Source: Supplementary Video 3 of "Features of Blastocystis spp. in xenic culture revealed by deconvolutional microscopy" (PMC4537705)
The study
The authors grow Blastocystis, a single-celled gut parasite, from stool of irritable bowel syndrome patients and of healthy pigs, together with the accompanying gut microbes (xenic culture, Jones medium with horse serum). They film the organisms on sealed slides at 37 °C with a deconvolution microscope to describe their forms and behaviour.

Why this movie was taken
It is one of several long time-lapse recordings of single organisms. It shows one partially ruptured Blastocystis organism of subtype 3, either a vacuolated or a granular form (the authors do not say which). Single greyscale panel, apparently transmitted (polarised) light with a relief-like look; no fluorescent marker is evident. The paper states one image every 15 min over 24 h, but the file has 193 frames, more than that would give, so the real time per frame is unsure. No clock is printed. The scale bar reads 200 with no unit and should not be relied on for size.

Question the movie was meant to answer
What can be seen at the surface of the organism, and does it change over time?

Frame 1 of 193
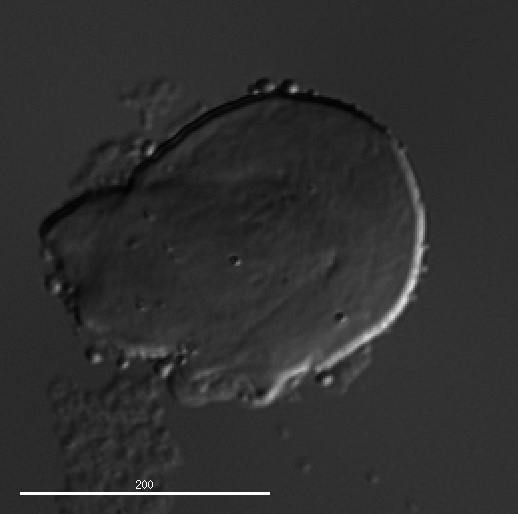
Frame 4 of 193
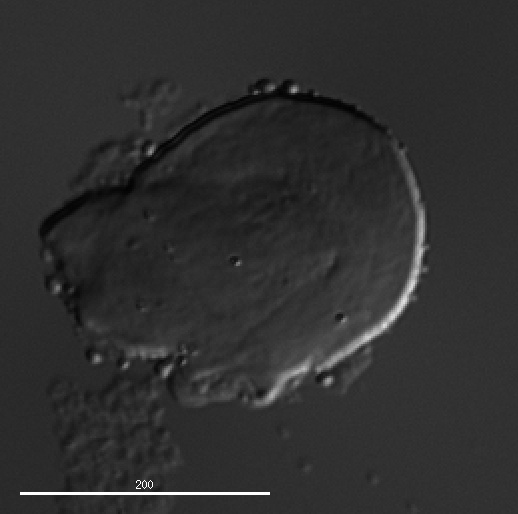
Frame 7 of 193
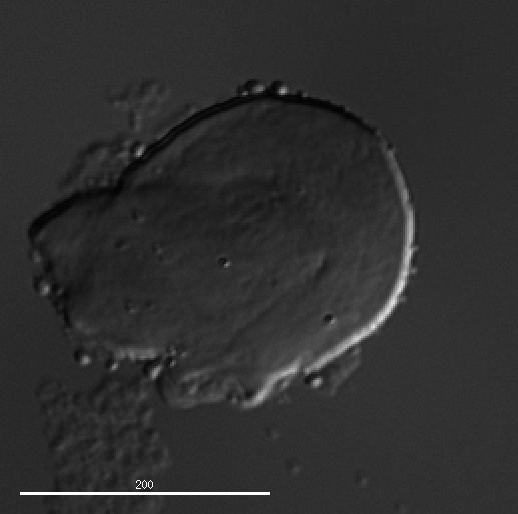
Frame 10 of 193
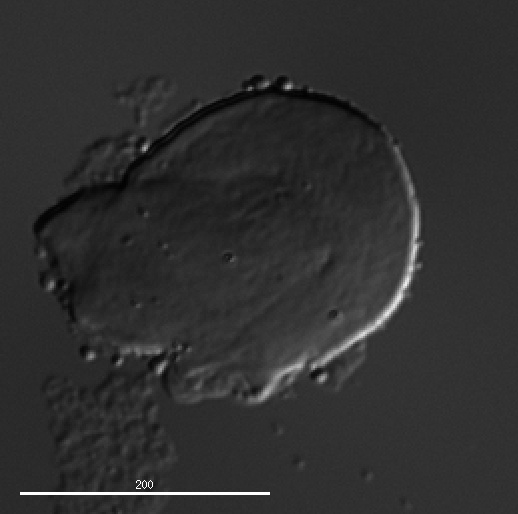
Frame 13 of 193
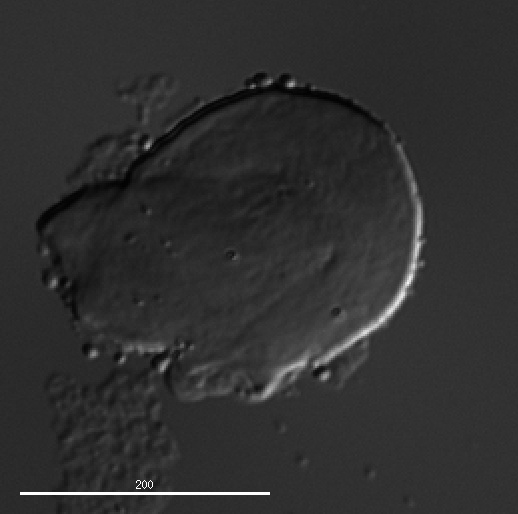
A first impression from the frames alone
The pore-like cycling is a shared switch that does not follow sideways position one-to-one. Seen: both spots repeatedly turn together from rings to compact points with a bright edge and back (compact at 44, 77, 94 and 110; rings at 61, 88, 99 and 116), while mats and specks outside the cell lose contrast in the compact frames. New detail: spot state is not set by where the field lies. The spots are compact at 94 but already rings at 99, although the cell lies further along the same sideways excursion at 99. They are compact at 6 and plainer at 10, with the cell at nearly the same sideways position. The compact phase therefore seems to come early in each excursion and to end before the field returns. Inference: a transient in height, for example uneven heating of slide and stage, with the sideways drift lagging behind, would fit. A real pore response to a shared temperature pulse is a weaker alternative that would not explain the dimming outside the cell. This matters because the authors report opening and closing pores, and this kind of disturbance could imitate them.

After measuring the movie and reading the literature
Parasite "pores" that blink follow the microscope's focus
Two spots on one gut parasite, published as pores that open and close, mostly change when debris outside the cell gains and loses contrast, so their blinking is best explained by a repeating change of focus, with a sideways drift trailing behind.

Focal height was never measured: the movie has no z-stack, beads, or focus or temperature log. What follows is inferred from contrast in one cell and two spots.

The source paper reports that pores on this partly ruptured Blastocystis open and close for 24 h. Its Fig. 8 calls the ring-like look 'open' and the compact look 'closed'. The first reader proposed a shared optical switch not tied one-to-one to sideways position. The pixels confirm this, with limits.

The central spot turns compact 14 times, every 13.2 +/- 2.3 frames. Bacterial mats and free specks outside the cell dim in 13 of those 14 events, with no measurable delay (0.01 frame). Correlation is 0.93, against at most 0.24 for time-shifted controls. The marginal spot follows in 10 of 14 events, including all of the first nine; after frame 110 it follows poorly (r = 0.44). A few frames disagree, notably frame 2. Event size tracks outside dimming strongly for one mat but weakly for two other objects over the whole movie.

Outside contrast predicts held-out spot state (R2 0.87 and 0.76), much better than sideways position (0.22 and 0.20). Once it is removed, the two spots share nothing detectable (r = -0.03), whereas an artificial switch added to both would have shown (0.28). Five of five other specks change in the opposite sense, as objects at a different height should.

The sideways movement trails the switch by about 1.4 frames (1.1 to 1.7), later in 12 events and simultaneous in 2. At one and the same position the spot is compact on the way out and a ring on the way back, and mats differ likewise. That is the reader's contrast between frames 94 and 99.

The best explanation is a repeating change of focal height with lagging drift, about 93% likely: pores on the cell should not dim debris outside it. The cause is untested. Heating is plausible, since a 3 C variation moved focus by 40 um in another microscope (PMC5943362); stage tracking is an alternative, as the paper used it. A small true pore response cannot be excluded.

None of the three other movies shows the cycle, although the same kind of measure finds it here; they contain no comparable spots. The paper shows the spot changes but not the outside dimming or the lag, and I found no published correction. The spots may be real pits; it is their opening and closing that this movie does not support.

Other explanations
1) Real pore opening and closing unrelated to focus: does not explain dimming outside the cell in 13 of 14 events. About 3%; the weak late behaviour of B is the only item that leaves it room. 2) Real pore response to a pulse that also moves focus: not excluded in principle; whole-movie shared residual is absent, and an added switch of 0.4 x maximum would have been seen, but a smaller one would not. About 4%. 3) Sideways position sets the look: rejected; different state at the same x outbound and on return, and excursion size does not follow spot size over 14 events (rho -0.12, p 0.68). 4) Autofocus or tracking steps rather than heat as the cause of the focus change: untested; the paper mentions cell tracking. Shifts are not whole-pixel, which argues against a software shift but not stage moves. 5) Compression or splicing: unlikely; changes last several frames and a blank patch does not follow them (r about -0.1).

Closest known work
PMC4537705 (opened; nearest): same movie and same two spots, read as pores opening and closing. New here: the match to outside dimming, the 1.4-frame lag of sideways drift, and the lack of a shared residual. PMC5943362 (passages opened): a chamber allowed to vary by 3 C moved the stage by 40 um over 24 h to hold focus; same kind of disturbance, but yeast and no pores, and no lag between axial and sideways drift in the passages read. PMC6115916 (passages opened): surface of Blastocystis by SEM; found passages do not discuss opening pores. Search results only, not opened: PMC11355451, PMC10022679, PMC9028424, PMC4664278. Six searches showed no paper questioning the pore cycle, in the openly licensed part only.

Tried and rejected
First registration locked to 2-px steps; repeated after smoothing, which removed the locking. Undetrended correlations with edge beads were about +0.1 to +0.2, because these beads fade; detrended they are -0.70 to -0.82. The rho of -0.95 for event size was at first taken as general; it holds for one mat only over all events. The in-sample shared residual (0.006) came from a flexible fit and is replaced by the cross-validated one (-0.03). Sideways position as sole cause: rejected. The cycle in other movies: absent.

